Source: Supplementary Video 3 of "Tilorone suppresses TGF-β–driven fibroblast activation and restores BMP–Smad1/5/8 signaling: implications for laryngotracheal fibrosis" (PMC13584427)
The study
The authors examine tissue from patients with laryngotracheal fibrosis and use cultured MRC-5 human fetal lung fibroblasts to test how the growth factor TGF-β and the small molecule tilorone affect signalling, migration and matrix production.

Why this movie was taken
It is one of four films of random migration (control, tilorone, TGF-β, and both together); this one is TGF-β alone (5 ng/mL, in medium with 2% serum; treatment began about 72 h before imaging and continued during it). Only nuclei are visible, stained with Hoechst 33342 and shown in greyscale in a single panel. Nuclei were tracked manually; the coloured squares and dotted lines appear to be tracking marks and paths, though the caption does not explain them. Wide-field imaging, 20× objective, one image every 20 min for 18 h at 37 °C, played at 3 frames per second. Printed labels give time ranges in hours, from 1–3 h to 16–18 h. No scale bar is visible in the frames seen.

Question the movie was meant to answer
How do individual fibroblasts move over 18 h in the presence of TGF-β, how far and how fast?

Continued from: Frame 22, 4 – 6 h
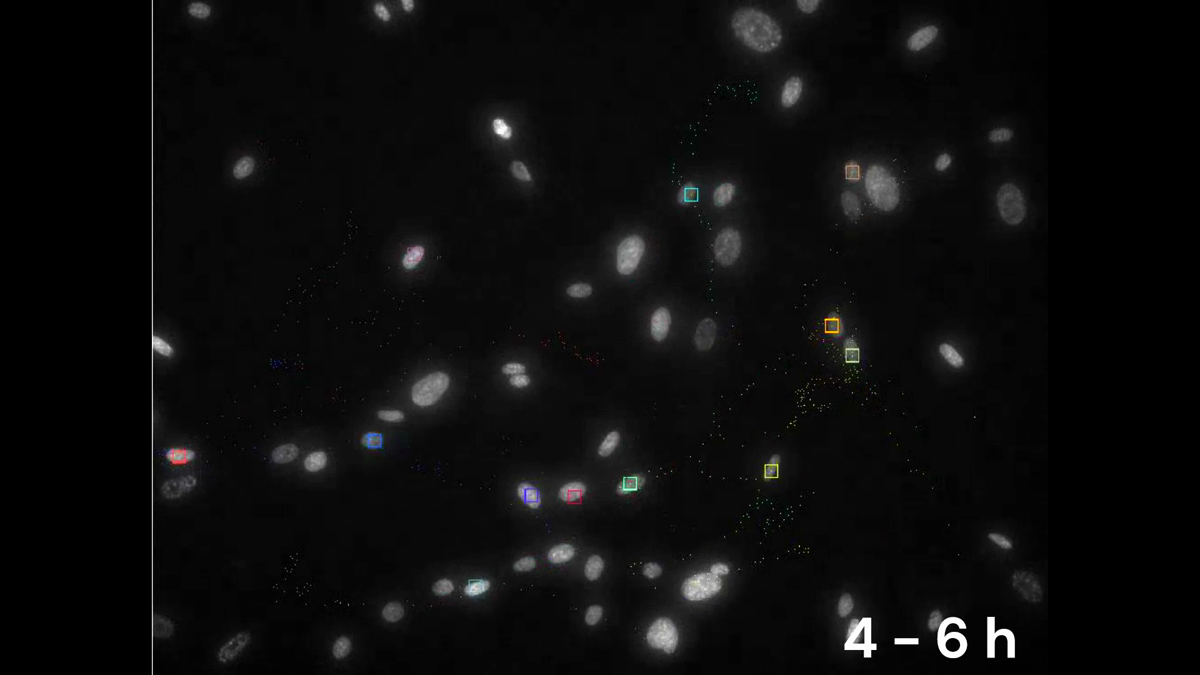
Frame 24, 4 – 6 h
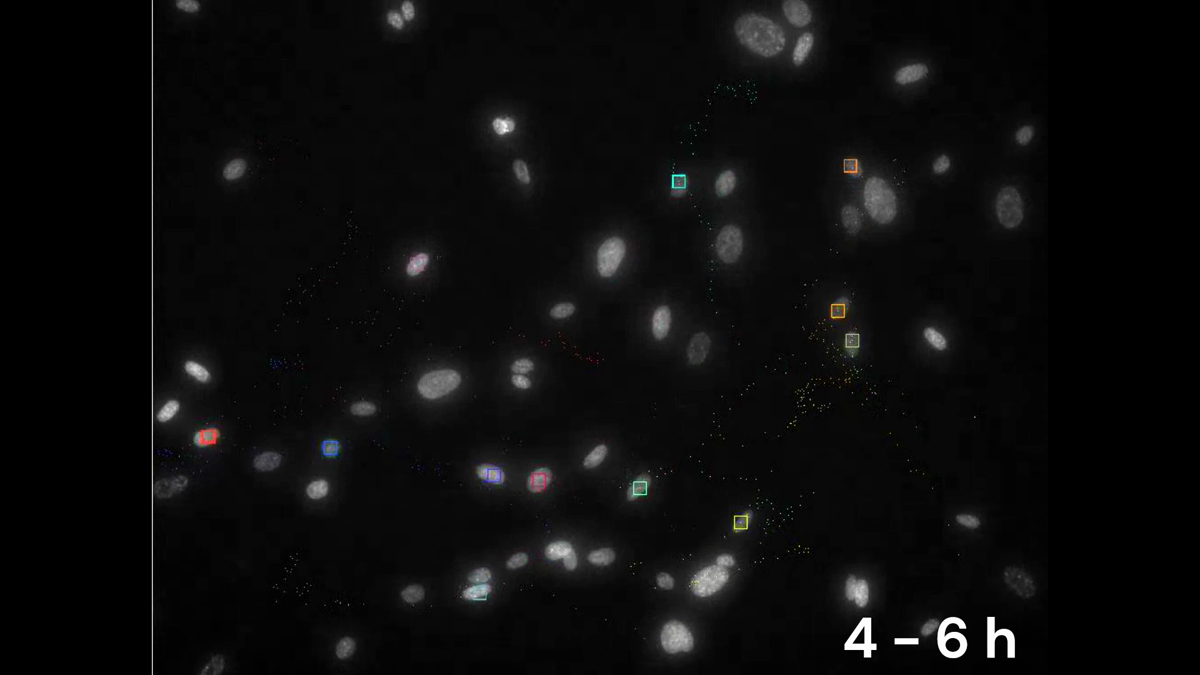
The fibroblasts keep crawling at very different speeds, and several converge until their nuclei overlap. Near the bottom, a small nucleus crosses more than two of its lengths in about 40 min, passes the old trio and comes to overlap one member, while another member turns nearly a quarter-turn with little travel. To their left, a nucleus slides onto a tracked neighbour, and two at lower right also draw together. The cells probably pass over or under one another rather than stopping on contact, though DNA alone cannot confirm this.

Among the three tracked cells near centre-bottom, two travel left together and the third moves the opposite way, so this is not field drift. The leader swings its nucleus toward its path, as in a polarised cell. The tracked cell to their right sustains its run for over two lengths, suggesting some surges reflect lasting polarity rather than a single rear release.

The close small pair pivots again but stays together. The compact upper nucleus changes its lobes without dividing.

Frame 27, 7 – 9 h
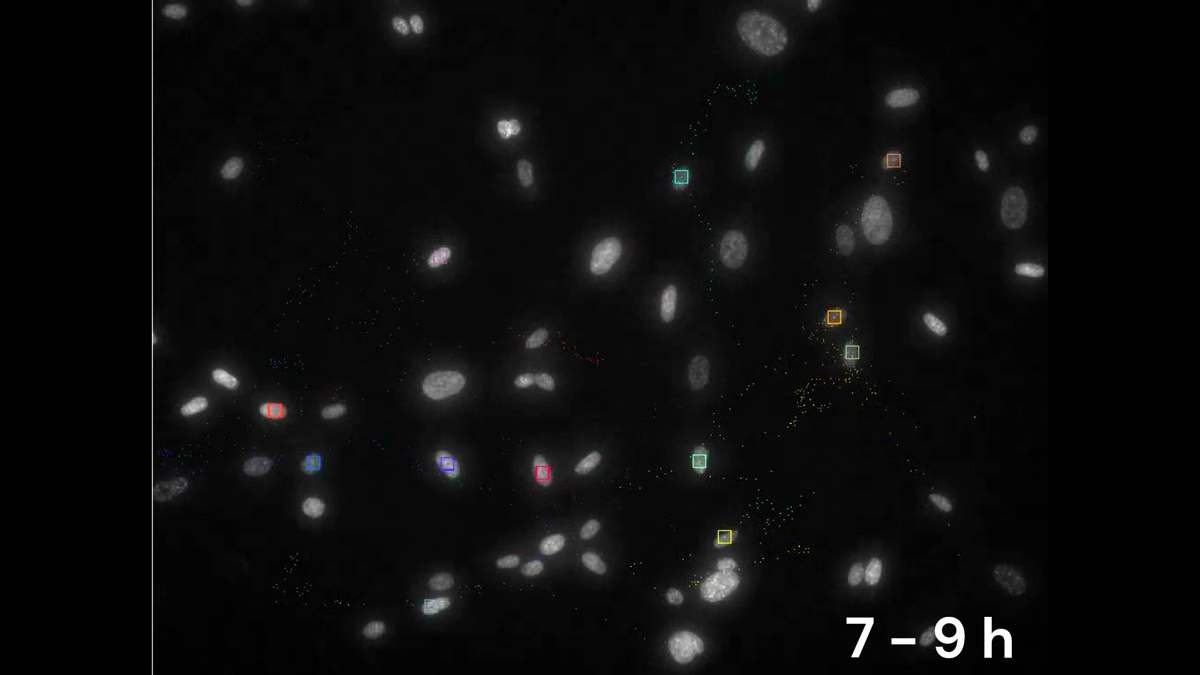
The fibroblasts keep passing one another after their nuclei overlap, so the convergences noted last time did not become lasting attachments. Near the bottom, the overlapped small nucleus slides clear. To its left, the tracked nucleus and the one lying over it part in opposite directions, each by about two lengths. The lower-right pair also separates. Adhesion between these cells, if they touch, must be weak or short-lived.

On the left, one tracked cell moves nearly three nuclear lengths at a steady pace, while two untracked neighbours go the same way by about one length each. A cell ahead comes toward them, so this is not field drift; shared matrix or chance could explain the alignment. By contrast, the upper-right tracked cell does nearly all its travel in the second step, a burst such as rear release would give. Steady and bursty motility thus coexist under TGF-β.

The small pair left of centre pivots about a quarter-turn, still adjacent. The compact upper nucleus remains lobed and undivided.

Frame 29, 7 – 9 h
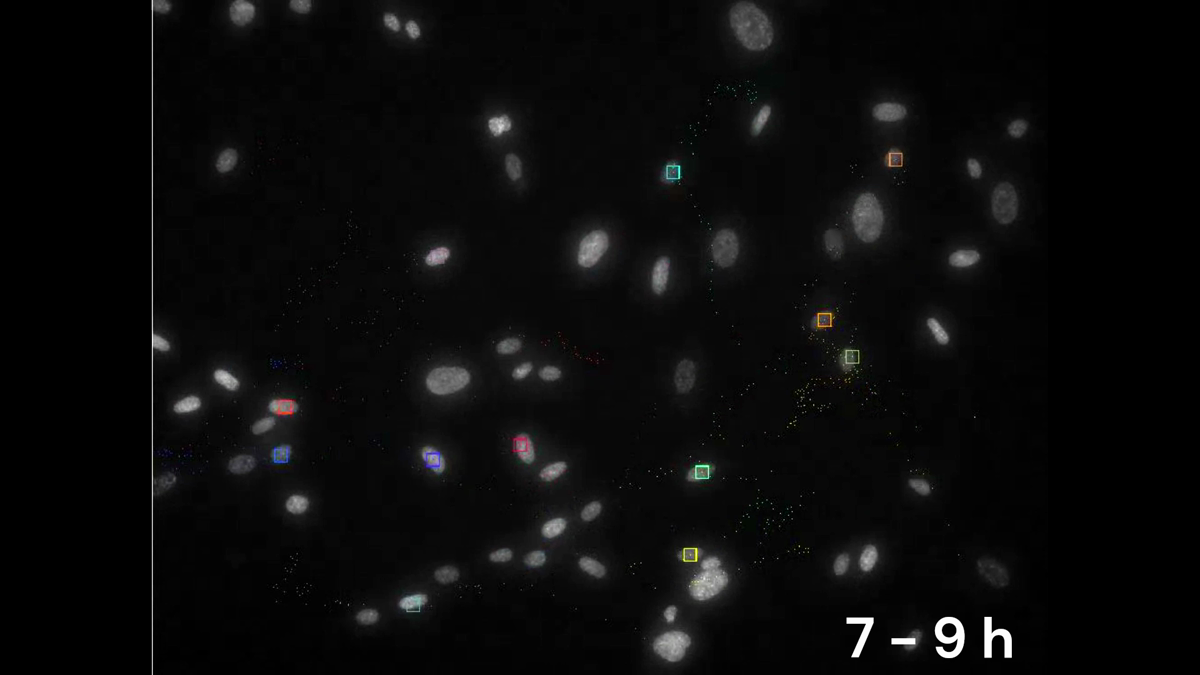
Individual fibroblasts make long runs while their neighbours barely advance, so TGF-β-treated cells still differ sharply in motility. On the left, a small nucleus appears to travel nearly three of its lengths, passing a tracked cell that edges the other way. At far right another covers about two lengths along its long axis, as in a polarised cell pulling itself forward. Near centre-bottom, a tracked nucleus turns from upright to nearly crosswise with little travel, probably as the cell repolarises.

The small pair left of centre now shows a clear gap. That favours two separating cells, perhaps sisters, over one binucleate cell, without excluding it. Near the bottom, the large nucleus and its small companion stay together, so not every association is brief.

Many nuclei, including the compact upper one, share a shift of nearly half a nuclear length up and left, probably stage drift that biases short displacements. The compact nucleus is clearly lobed but still in one piece, and it is about 70% larger than at the start. Gradual enlargement fits chromatin loosening in a misshapen nucleus, perhaps after a failed mitosis, better than fragmentation in a dying cell.

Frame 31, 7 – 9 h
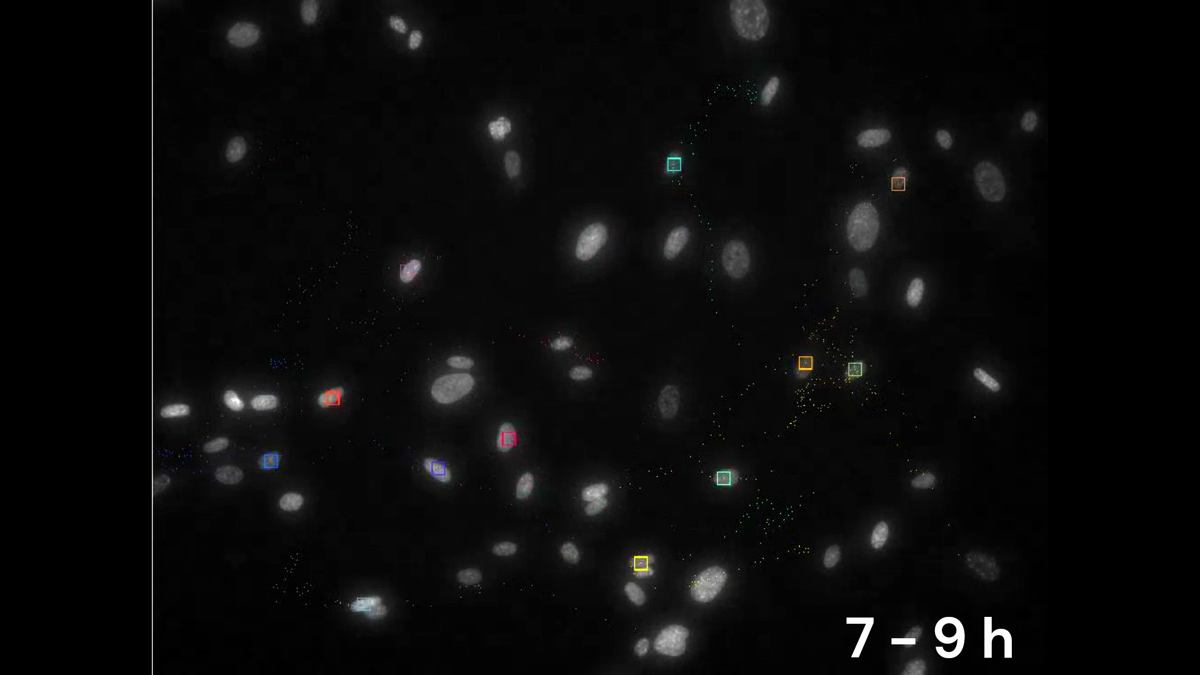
The fibroblasts are rearranging quickly, with several runs of two or more nuclear lengths in about 40 min, in varied directions. On the left, the tracked cell and probably two untracked cells behind it move right, while a neighbour beneath goes left. That rules out field drift, and shared matrix or brief contact could produce such streaming. At right, an elongated nucleus advances steadily along its long axis, as in a persistently polarised cell.

Near the bottom, a tracked cell does nearly all its travel in the second step, and the adjacent large nucleus's small companion seems to leave with it, so that association was temporary. Two other pairs come to overlap, one involving the lower-left tracked cell, suggesting cells cross rather than stop.

The small pair left of centre moves right together despite its gap, consistent with loosely associated sisters. The compact upper nucleus is now clearly multilobed but persists, so a surviving cell misshapen by faulty mitosis remains an alternative to death.

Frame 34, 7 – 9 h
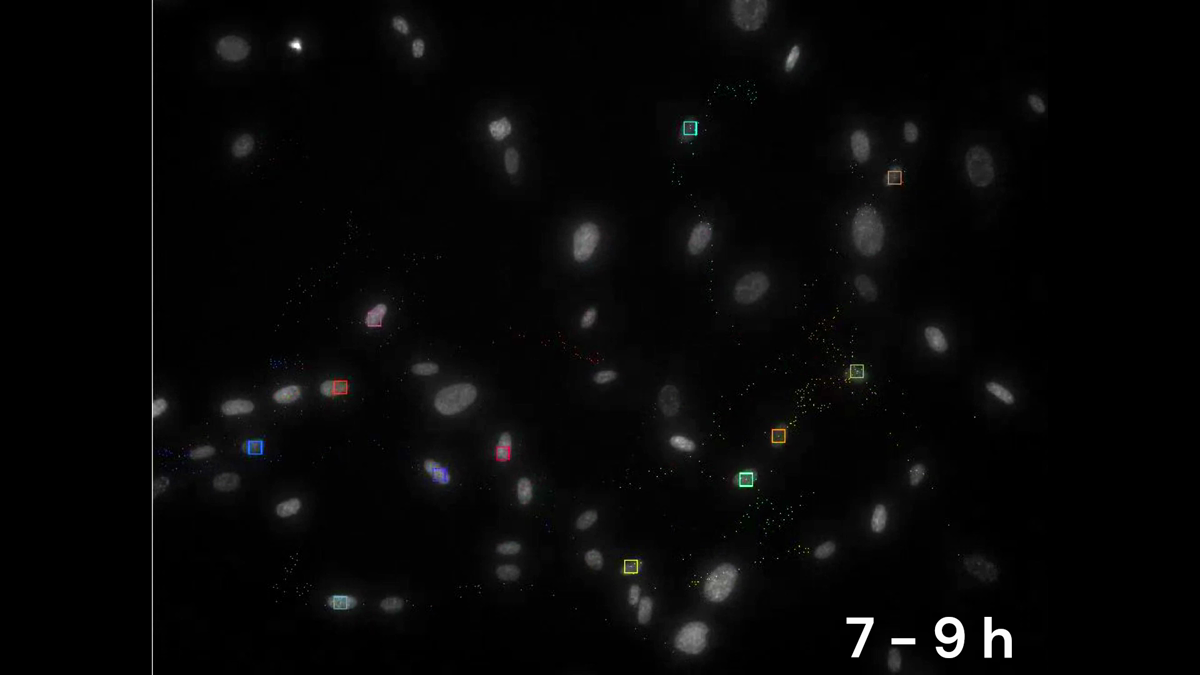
Several overlapping fibroblasts resolve into separate movers, again suggesting that close encounters do not bind these cells together. Near the centre-bottom, one member of an overlapping pair travels more than three nuclear lengths at a fairly even pace over about 40 min, while its partner edges the opposite way. The lower-left tracked cell likewise parts from its neighbour. The tracked cell on the upper left runs about two lengths along its nuclear axis, as in a polarised cell, whereas a nucleus at upper right turns nearly a quarter-turn with little travel. The small pair left of centre moves further apart, weakening the binucleate alternative.

In the last step, a nucleus near the upper-left edge disappears and a tiny, intensely bright body appears nearby. The same cell may have condensed its chromatin for mitosis or death, but drifting dead material is possible. The older compact nucleus looks less lobed and still does not divide, so its changing shape alone does not show progressive fragmentation.

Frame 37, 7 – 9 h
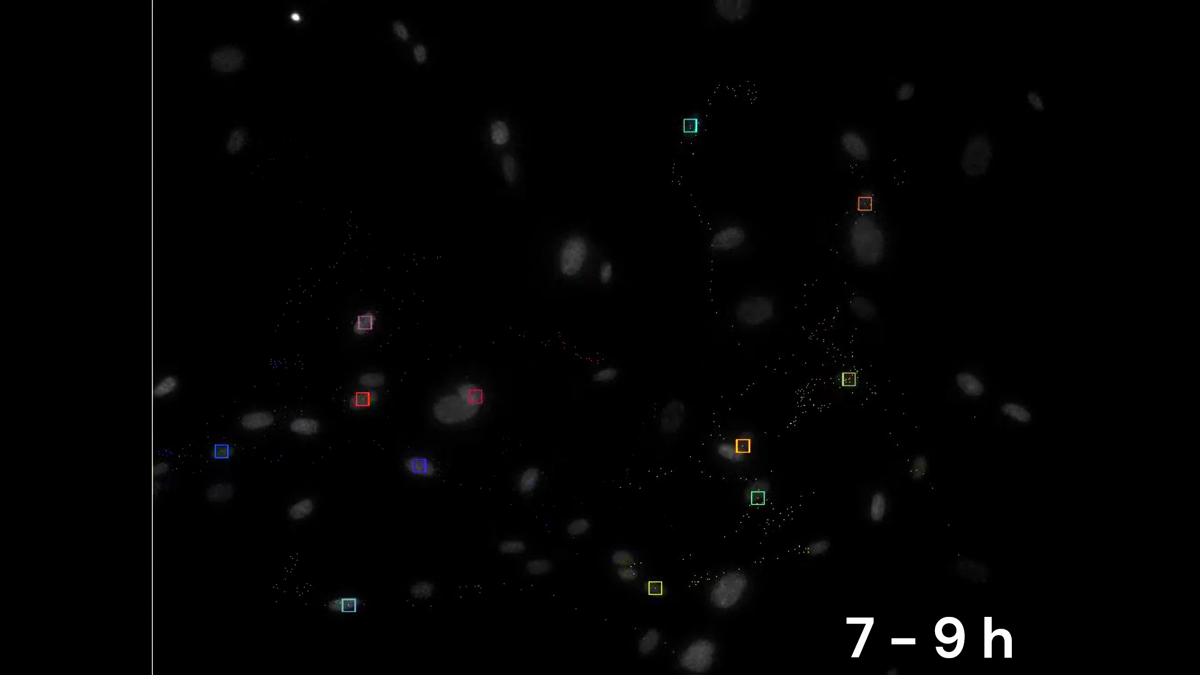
The fibroblasts keep crawling individually, and several runs end with nuclei abutting or overlapping. Left of centre, a tracked nucleus first tilts toward its coming path with little travel, then covers about two nuclear lengths in the second step and overlaps the large nucleus. That order fits a cell that repolarises before surging, perhaps as its rear releases. A small nucleus in the upper centre instead travels about two lengths in the first step, then nearly stops beside another large one.

On the left, the tracked cell and two untracked cells behind it still edge right, so that streaming persists, while a small nucleus comes steadily the other way to meet it.

The compact upper nucleus is now a smoother oval, about three-quarters larger than at the start and still about twice as bright as its nearest neighbour. A body that enlarges and smooths over hours is not dying by fragmentation; it is more likely a surviving nucleus whose chromatin has loosened, perhaps with extra DNA. The tiny dense body rounds up without separating, consistent with a dying cell. Nuclei dim together while it stays bright, so this is probably display scaling to the brightest object, not DNA loss.

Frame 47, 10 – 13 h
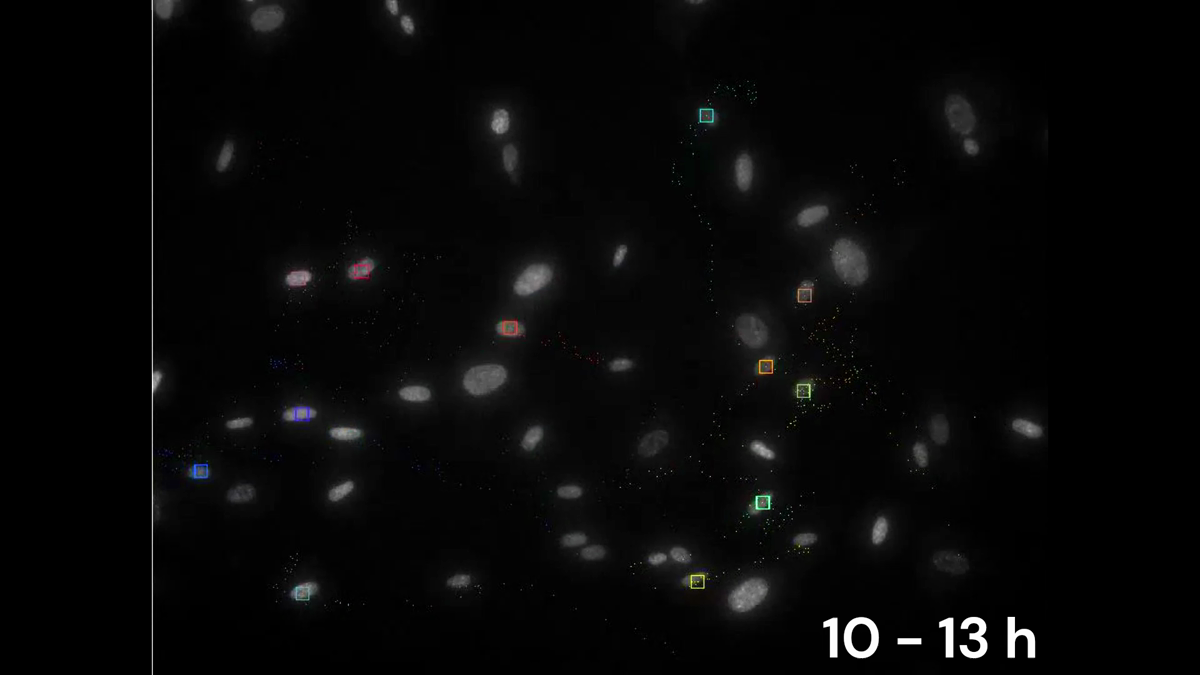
The fibroblasts on the left pass through a crowded meeting and keep going, so close encounters still do not stop them or make them travel as a group. The cells I described as streaming right split up: one tracked cell runs about six nuclear lengths right in roughly 2.3 h and an untracked one goes the same way, while another turns back left. Two tracked cells cross past them leftward, one after sliding off the large nucleus, which itself shifts less than its length. Their shared direction was therefore temporary, probably because each cell holds its own front-rear polarity. Their speeds rise and fall separately: one starts almost still and reaches about 1.7 lengths per 20 min, another peaks near two, and the rightward one pauses before speeding up. On the right, the overlapping tracked cell and its partner also part.

The formerly compact upper nucleus stays oval, intact and nearly stationary, further favouring survival. The tiny dense body reaches the upper edge beside an intact nucleus, then lies over a pale oval nucleus for about two images before it is lost from view. Staying tiny, dense and undivided for over two hours, it is probably dead material that neighbouring cells touch or carry. Nuclei brighten together once it has gone, as display scaling would produce.

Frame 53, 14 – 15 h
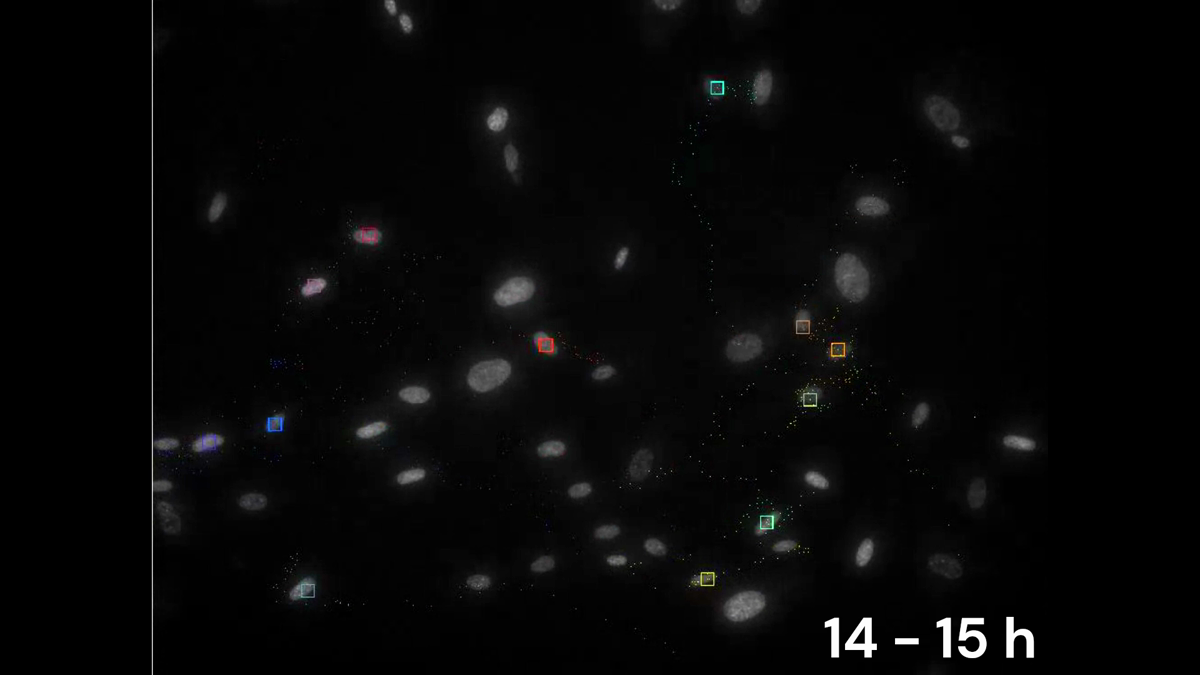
The fibroblasts keep crossing paths without joining or stopping. On the left, two tracked cells meet head-on, their nuclei lie side by side, and within about an image or two they are apart; each covers three to four nuclear lengths in about 80 min. An untracked cell runs ahead of the leftward one. Near the bottom, two small neighbouring nuclei swap sides, and a nearby pair drifts left as its gap widens. Each cell probably keeps its own front-rear polarity, with any contact too weak or brief to override it.

Timing also differs between cells. The left-hand pair moves fastest around its meeting, whereas the tracked cell beside the large right-centre nucleus starts slowly and does most of its travel in a single later step, so these bursts belong to individual cells. In the upper right half, an untracked elongated nucleus instead advances steadily along its axis for over two lengths, as in a persistently polarised cell.

Most large nuclei shift less than half their length. The formerly compact upper nucleus stays oval and nearly still, again favouring survival.

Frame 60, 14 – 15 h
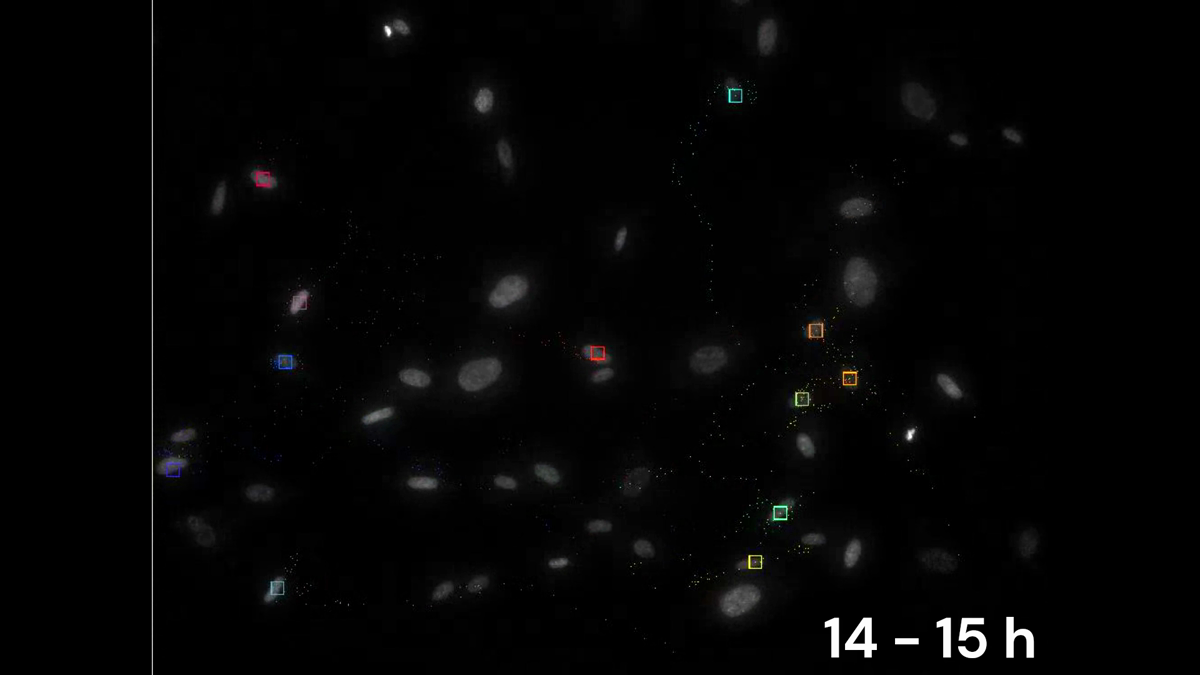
The fibroblasts keep crawling individually, but one close meeting now ends in retreat. On the left, a tracked cell heading down and left approaches another climbing toward it. Both nearly stop about a nuclear length or two apart, then the first backs away up and right. Contact inhibition of locomotion, where touching cells collapse their leading edges, would explain this, though spontaneous repolarisation could too. This qualifies my earlier view that encounters do not redirect these cells. The tracked cell above them continues about four lengths up and left.

Two compact, intensely bright chromatin bodies also appear in the same 20-min step: one where a nucleus at far right had just narrowed, the other, crescent-shaped, in place of one member of the upper-left pair. Such rapid condensation fits mitotic entry or apoptosis, and a crescent leans toward apoptosis. Neither has shown sister separation, so both remain possible.

Other nuclei dim, recover and dim again between images, partly before these bodies appear. DNA cannot come and go so fast, so this is exposure or display scaling.

